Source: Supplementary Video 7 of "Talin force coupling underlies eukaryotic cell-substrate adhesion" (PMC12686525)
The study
The authors compare talin from the amoeba Dictyostelium discoideum, which lacks canonical integrin receptors, with mammalian talin-1, using molecular force sensors, imaging and expression of the amoeba proteins in mammalian cells.

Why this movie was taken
Mouse fibroblasts lacking talin-1 and talin-2 (Tln1/2-/-; written Tal1/2-/- on the title card) express two Dictyostelium proteins: SibA, a transmembrane protein with similarities to β-integrins, and the talin TalA. Cells were seeded on non-adhesive pLL-PEG-coated glass and confined to a height of 5 µm with a micropillar device. Movies 5 (no added protein) and 6 (SibA only) are the comparisons. Brightfield, one panel, no fluorescent marker shown; 20x objective. The file opens with a text card. The printed clock, probably h:min:s, reads 14:27:00 at the end, whereas the legend says 12 h and the methods 8 h; the frame interval is not stated. Scale bar 50 µm.

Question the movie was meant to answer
How do talin-deficient fibroblasts expressing both SibA and TalA behave under confinement, in shape and in position, over several hours?

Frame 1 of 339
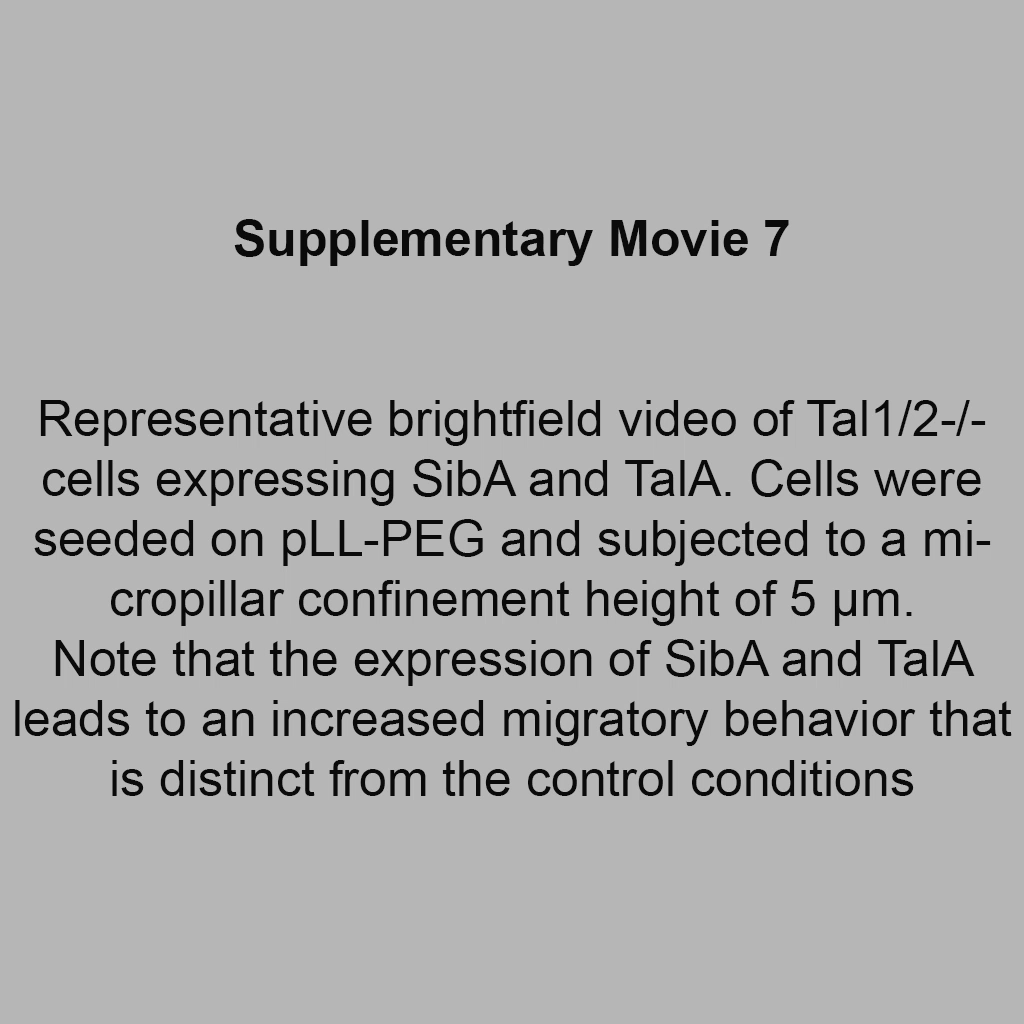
The system is a mouse fibroblast stripped of its usual grip. Fibroblasts normally pull themselves along through integrins, whose β-tails bind the talin head while the talin rod binds actin and vinculin, so that retrograde actin flow becomes traction on the substrate. Without talin-1 and talin-2, integrins are poorly activated and lack this link, and such cells generally stay round. Here the cells carry an amoeba pair instead: SibA, a transmembrane protein with β-integrin-like features, and TalA, which could couple SibA's tail to actin.

PEG-coated glass offers little to bind, and the 5 µm ceiling presses the cells from above and below. In other cell types, such confinement raises cortical contractility and can drive blebbing or amoeboid movement through friction alone, with no specific adhesion. The test is therefore whether SibA plus TalA adds enough coupling, or otherwise changes the cortex enough, to alter shape and displacement; only comparison with Movies 5 and 6 can separate this from confinement itself.

No cell is visible yet, so their starting state is unknown. The opening card states that the pair increases migration; that is the authors' conclusion, which the coming frames must support, and brightfield cannot show where either protein sits.

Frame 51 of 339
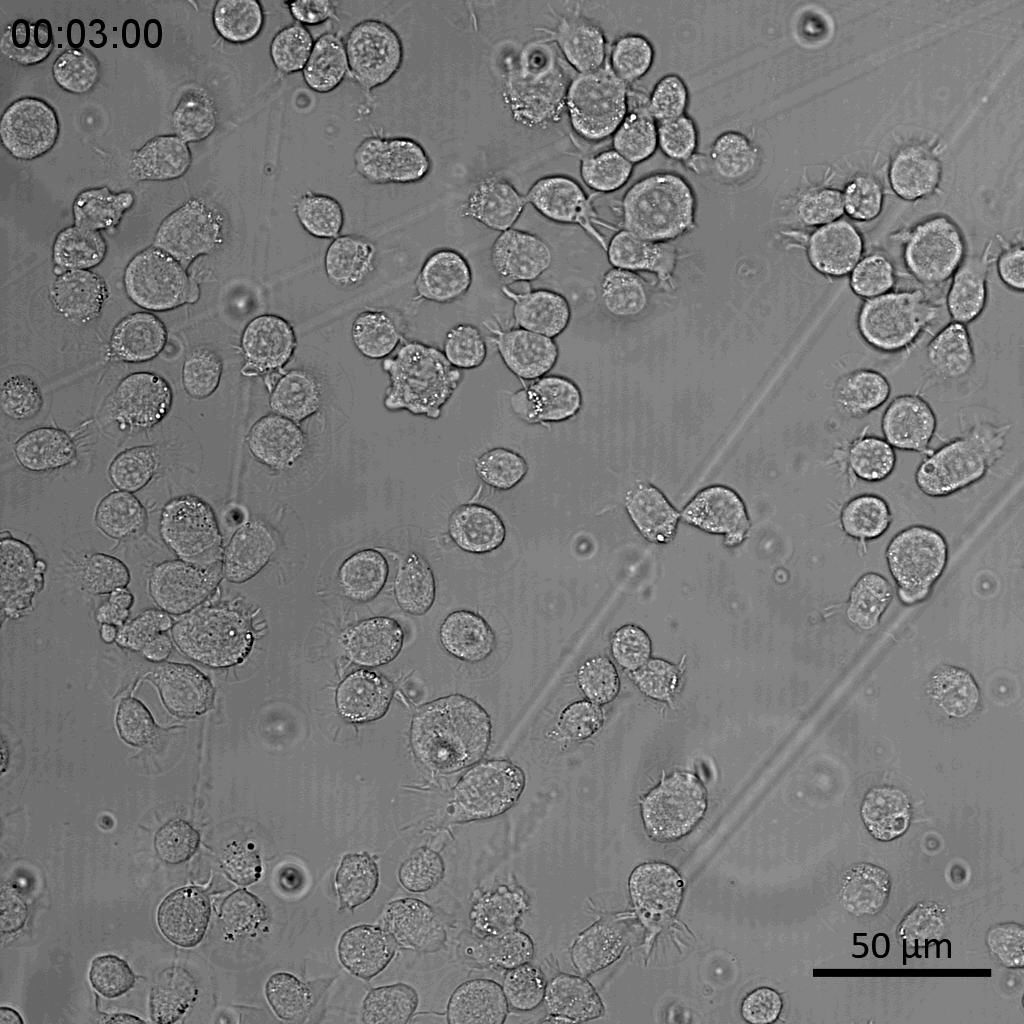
The cells start out mostly rounded, as expected for fibroblasts with little to grip: at 3 min on the clock, most are smooth-edged discs about 13–20 µm across, single or touching in small groups, and none shows the broad, spread lamella of an adherent fibroblast. Yet many are not featureless. Fine, hair-like processes project from their margins, often from one side only, suggesting local actin polarity. They could be filopodia, or retraction fibres left where membrane stuck; one frame cannot tell these apart, or tie them to SibA–TalA.

A few cells carry rounded bulges, probably blebs, where cortical pressure pushes membrane outward, as compression can cause. One pair is joined by a narrow neck, perhaps a late division or simply contact.

Displacement cannot be judged yet; this is the baseline. If the clock runs evenly to 14:27, each frame spans 3 min, giving about 14.4 h of recording ahead.

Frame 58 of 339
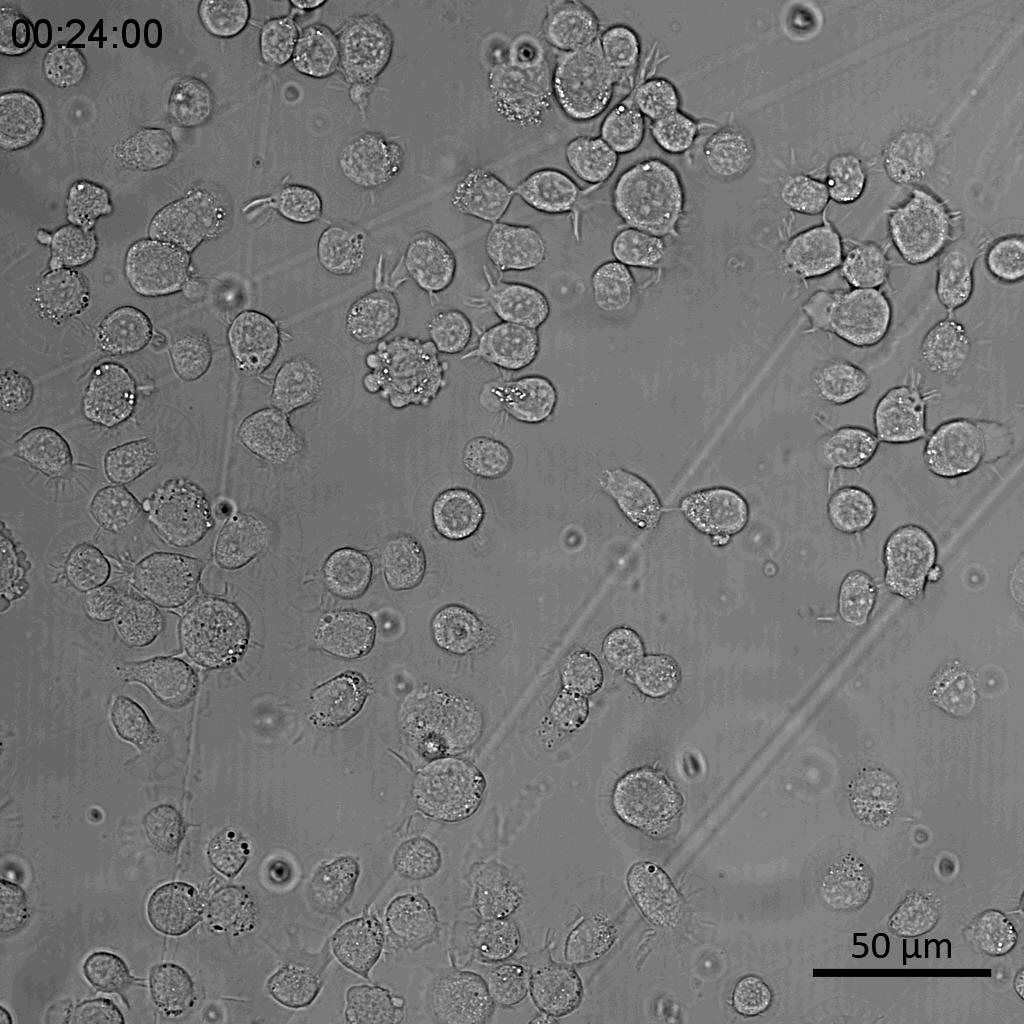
The cells are actively protruding but gaining little ground, as expected if actin pushes the membrane outward without firm coupling to the substrate. In the group beside the large gap, one cell loses the processes on one flank, bristles around much of its edge, then builds a broad, thin veil on the opposite side, reversing its polarity within about 12 minutes. A neighbour that began almost smooth grows a tuft of spikes. Because some processes appear anew on cells that have barely moved, they are at least partly active extensions such as filopodia, not just retraction fibres. Elsewhere, a large cell keeps blebbing, so pressure-driven and probably actin-driven protrusions coexist.

The necked pair has moved several micrometres apart, drawing out a thin thread; this favours a division bridge or adhesive tether over simple contact. Debris drifts with the field, and after allowing for it most cells have moved less than one diameter, so increased migration is not yet evident.

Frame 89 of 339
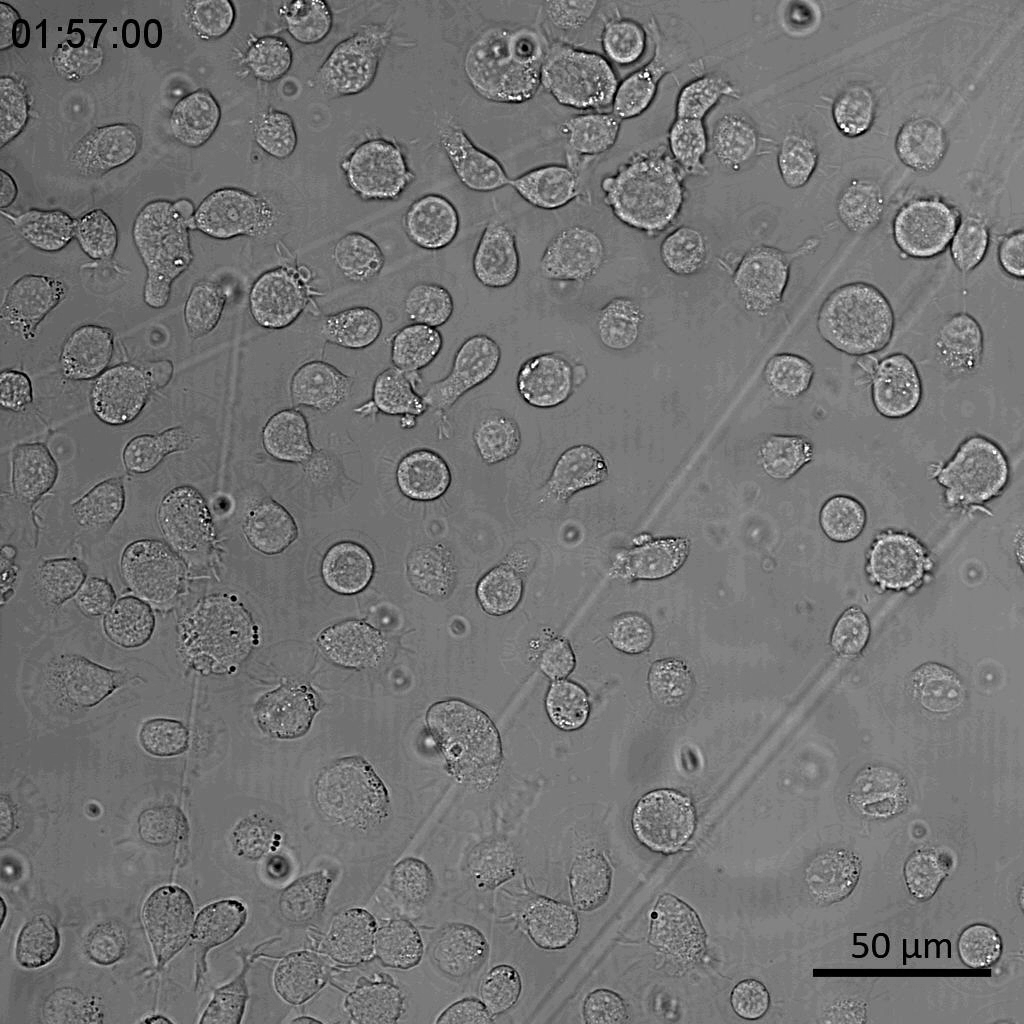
Some cells now convert polarity into net movement, so clusters loosen. Debris stays put, making the displacement real. The necked pair's thread is gone by 39 min, and one partner then travels about 17 µm in 93 min, its frayed, protrusive end leading and a bright granule at the rear even as its axis swings. A neighbour leaves its cluster early, then slows, trailing a thin tail opposite its motion; presumably its rear is still stuck. This suggests weak, intermittent grip at roughly 10 µm/h, though friction under confinement could also supply it.

Protrusion alone is not enough: one large cell shifts its veil from flank to flank, then rounds up where it began. Two others bleb persistently without travelling, probably because cortical pressure is not polarised into forward flow.

The large blebbing cell noted earlier constricts near 1:09 and becomes two touching, smaller cells, probably a division, so its blebbing may reflect mitotic cortical tension rather than compression alone.

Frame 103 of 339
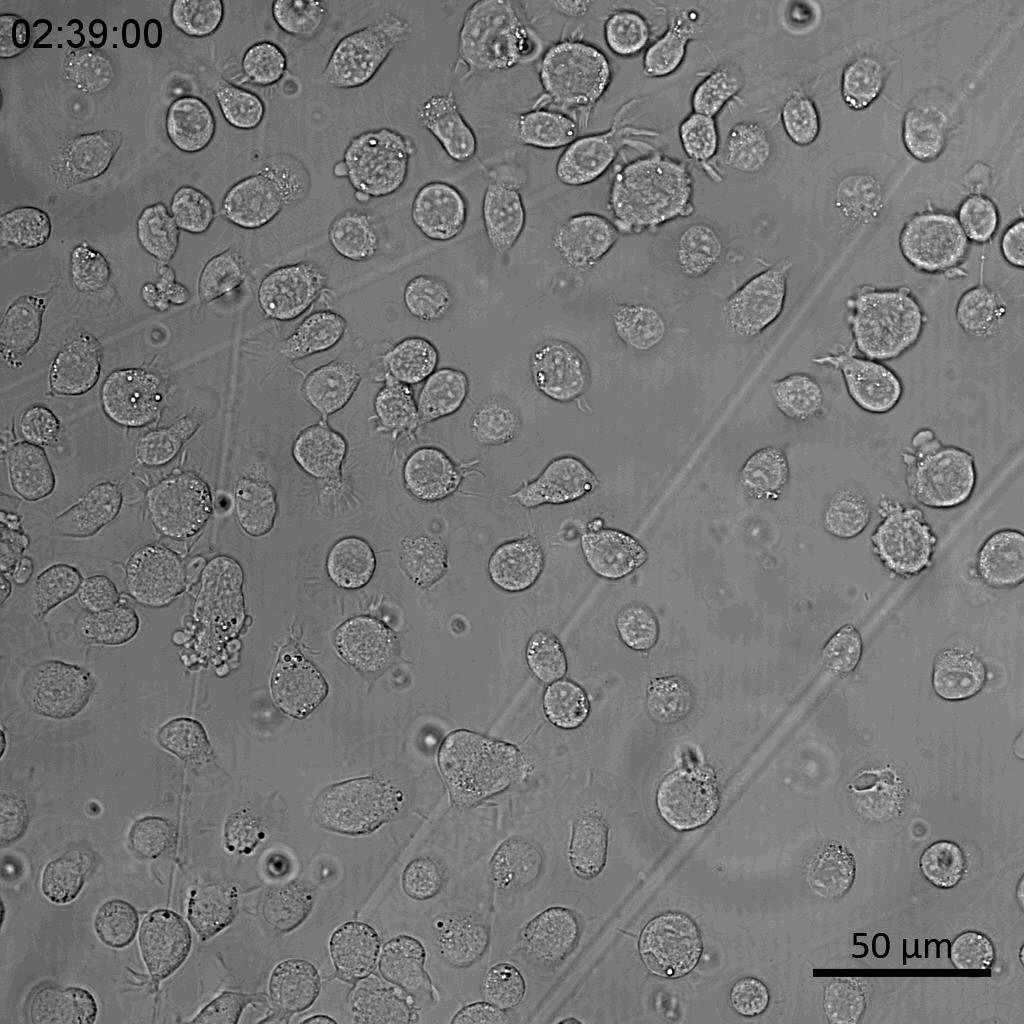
Polarised protrusion and cortical blebbing now give different outcomes: the first accompanies travel, the second mostly churns in place. The long-tethered pair below the upper cluster parts. One partner advances about 11–14 µm in 42 min behind long, forked processes, while the other leaves in the opposite direction. Their separation suggests enough traction to break a shared contact, although cortical tension could also help. A pointed process is not always the front: one teardrop-shaped cell shifts several micrometres away from its process, probably a held rear.

Blebbing is reversible. One large, stationary cell smooths around 2:12–2:24 and then blebs again. A neighbouring smooth disc starts to bleb by 2:03 and is still undivided at 2:39; its cortical pressure may be rising from confinement or before mitosis. At the last moment, another large cell bears a mass of bulges at one end; this could be strong contraction or early death. Many other rounded cells hardly move, so migration remains uneven.

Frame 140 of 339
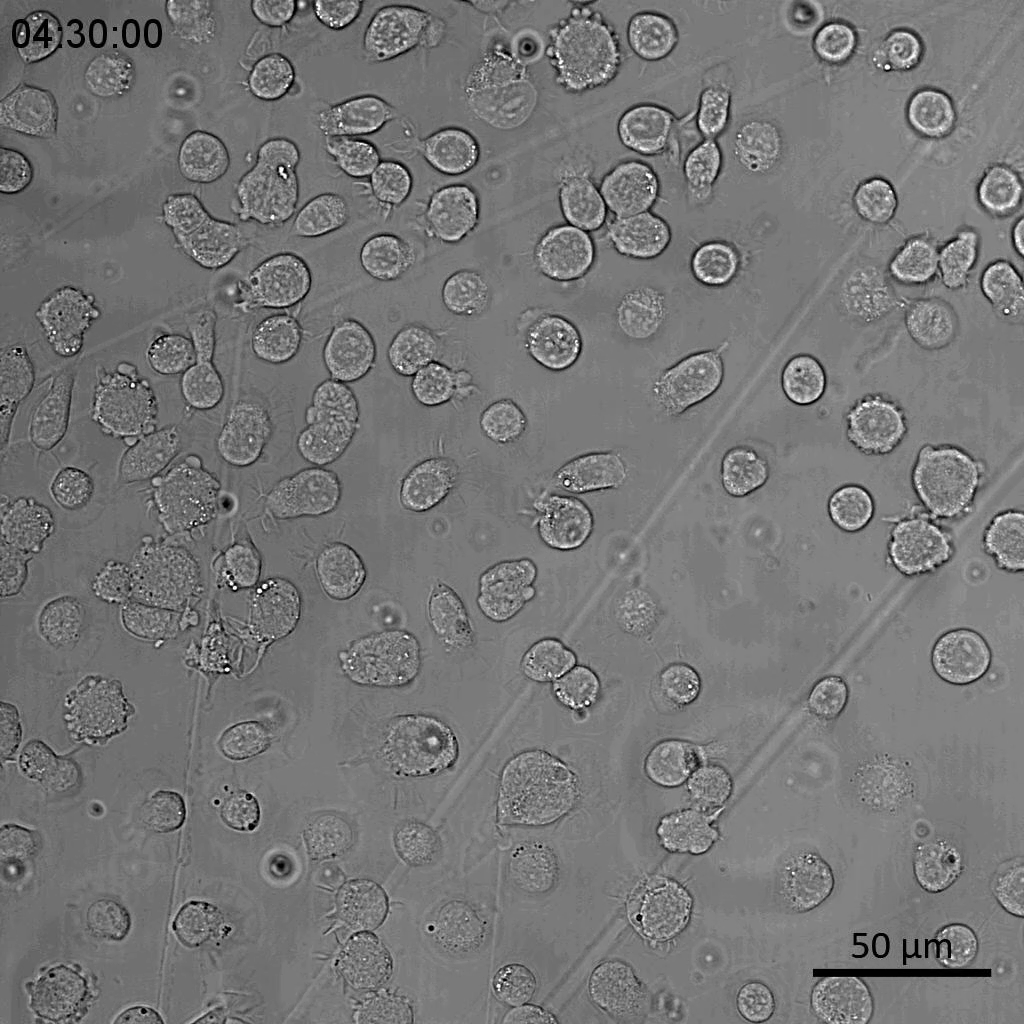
Some cells now hold one direction for most of the interval, so polarity is yielding sustained travel. One leaves the central cluster slowly at first, then keeps going, ending about 45 µm away in under two hours. Another, across the central gap, glides about 30 µm with its spiky end trailing and a faint veil ahead, so front extension keeps pace with rear release. These fastest cells exceed the earlier rate of roughly 10 µm/h. Contact with the cluster is not needed, but SibA–TalA grip and friction remain indistinguishable here.

Much of the blebbing now looks linked to division rather than failed migration. Four large cells with bulging or lumpy margins each cleave into two bodies, at about 2:57, 3:33, between 3:48 and 4:00, and at 4:06–4:09, and most daughters smooth within 10–20 min; mitotic cortical tension probably contributes. Other large cells still bleb undivided, and one near the gap pinches into two lobes at 3:33 but is a single blebbing cell again by 3:45, so confinement may also act and a furrow-like waist need not mean division. The cell with bulges at one end shrinks to dark, ragged remains, favouring death. Many small discs stay put.

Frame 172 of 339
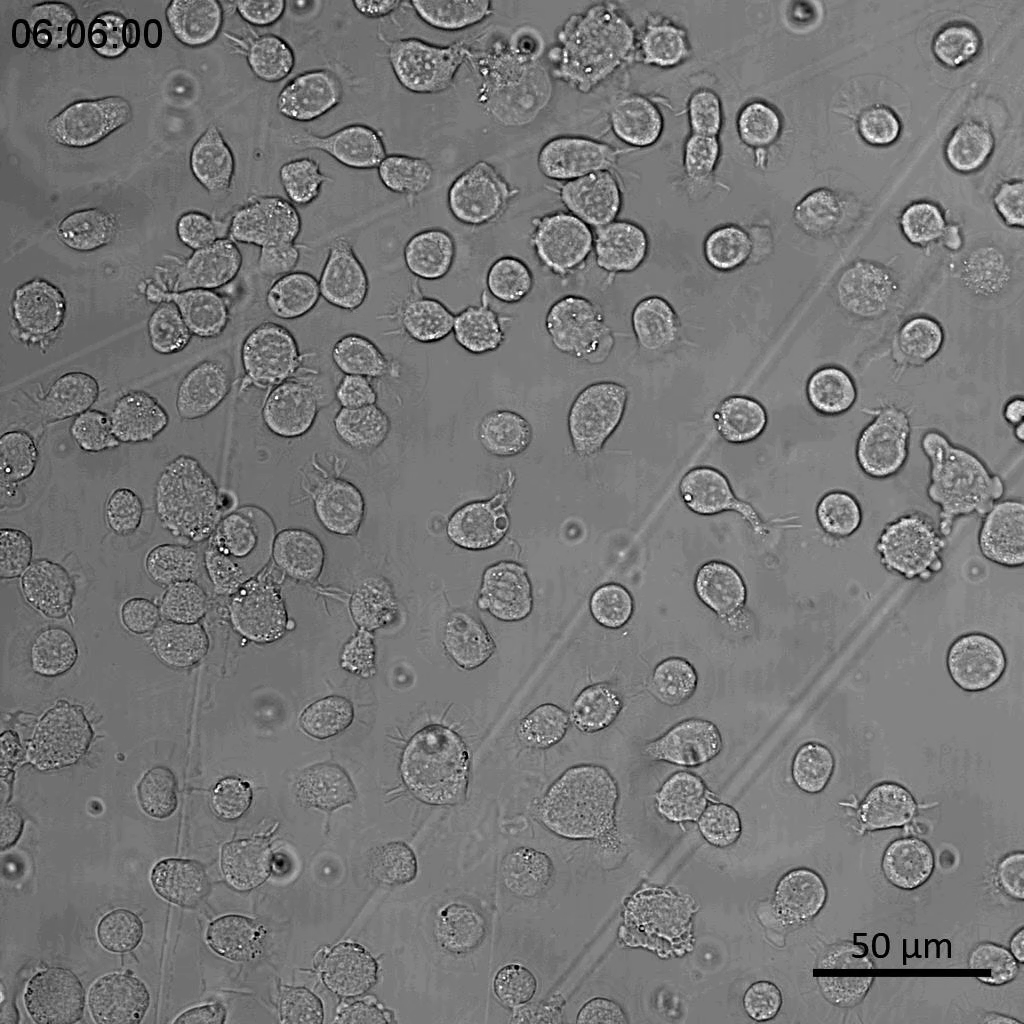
Sustained travel continues, and in the two fastest cells followed here the process-bearing end points forward. These neighbours, just beyond the central gap, leave together: the lower covers about 48 µm and the upper about 33 µm in 96 min. The upper carries a bright granule at its blunt rear and narrows ahead into a long, forked stalk, as if the front probes and holds while the rear contracts. A third cell glides about 28 µm the opposite way, so bulk flow cannot explain these movements. Brightfield still cannot say whether SibA–TalA or friction provides the grip.

Movement is also reversible: a loosely joined pair beside the gap separates by 5:33 and is touching again at 6:06.

A bilobed cell bulges, then becomes two smaller touching cells by 5:03, probably another division. By contrast, a large blebbing cell near the gap's far side stays undivided throughout, pushing out bigger lobes without travelling, so strong cortical pressure alone does not move it.

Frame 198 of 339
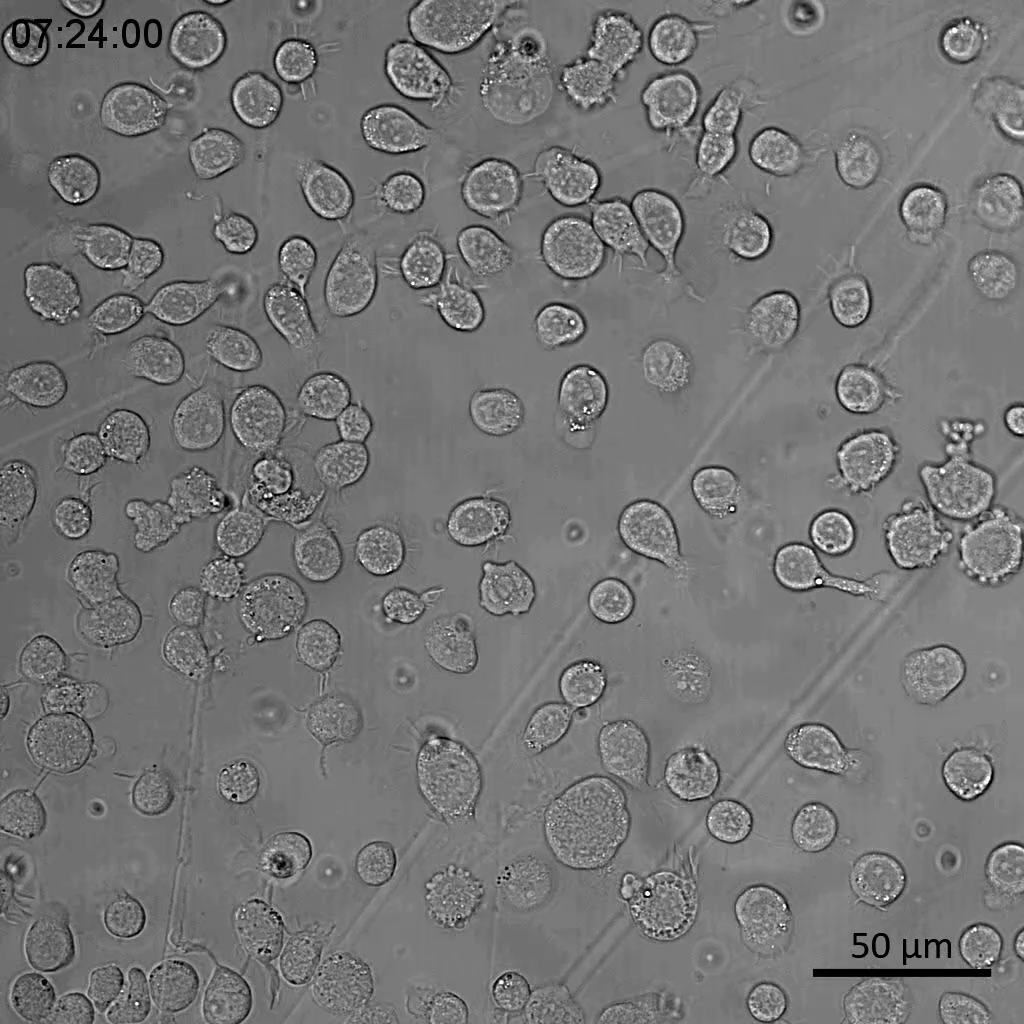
The fast cells keep their polarity, so protrusion at one end continues to produce travel for hours. The lower of the two fast neighbours adds about 53 µm in 78 min (roughly 40 µm/h), its tufted end still forward. Its stalked companion moves about 33 µm, and a teardrop cell above them about 35 µm, both narrow end first. The stalked cell now has a bright granule at the stalk's base, so that granule may not be a reliable rear marker. A small disc beside it barely shifts, arguing against a local current. The process-first travel looks like front-end pulling, but it does not point to TalA at the front: in migrating Dictyostelium, talin A gathers at the rear with myosin II (PMC6449030). SibA–TalA could act at either end here, or friction alone could suffice.

Elsewhere, two large blebbing cells have each given way to two rough, touching bodies by 7:24, probably divisions. Several other blebbing cells stay undivided and nearly in place; one extends a beaded outgrowth. In the left-hand cluster, a swollen clear envelope persists until 7:12, then vanishes, leaving granular remains, probably membrane rupture and death.

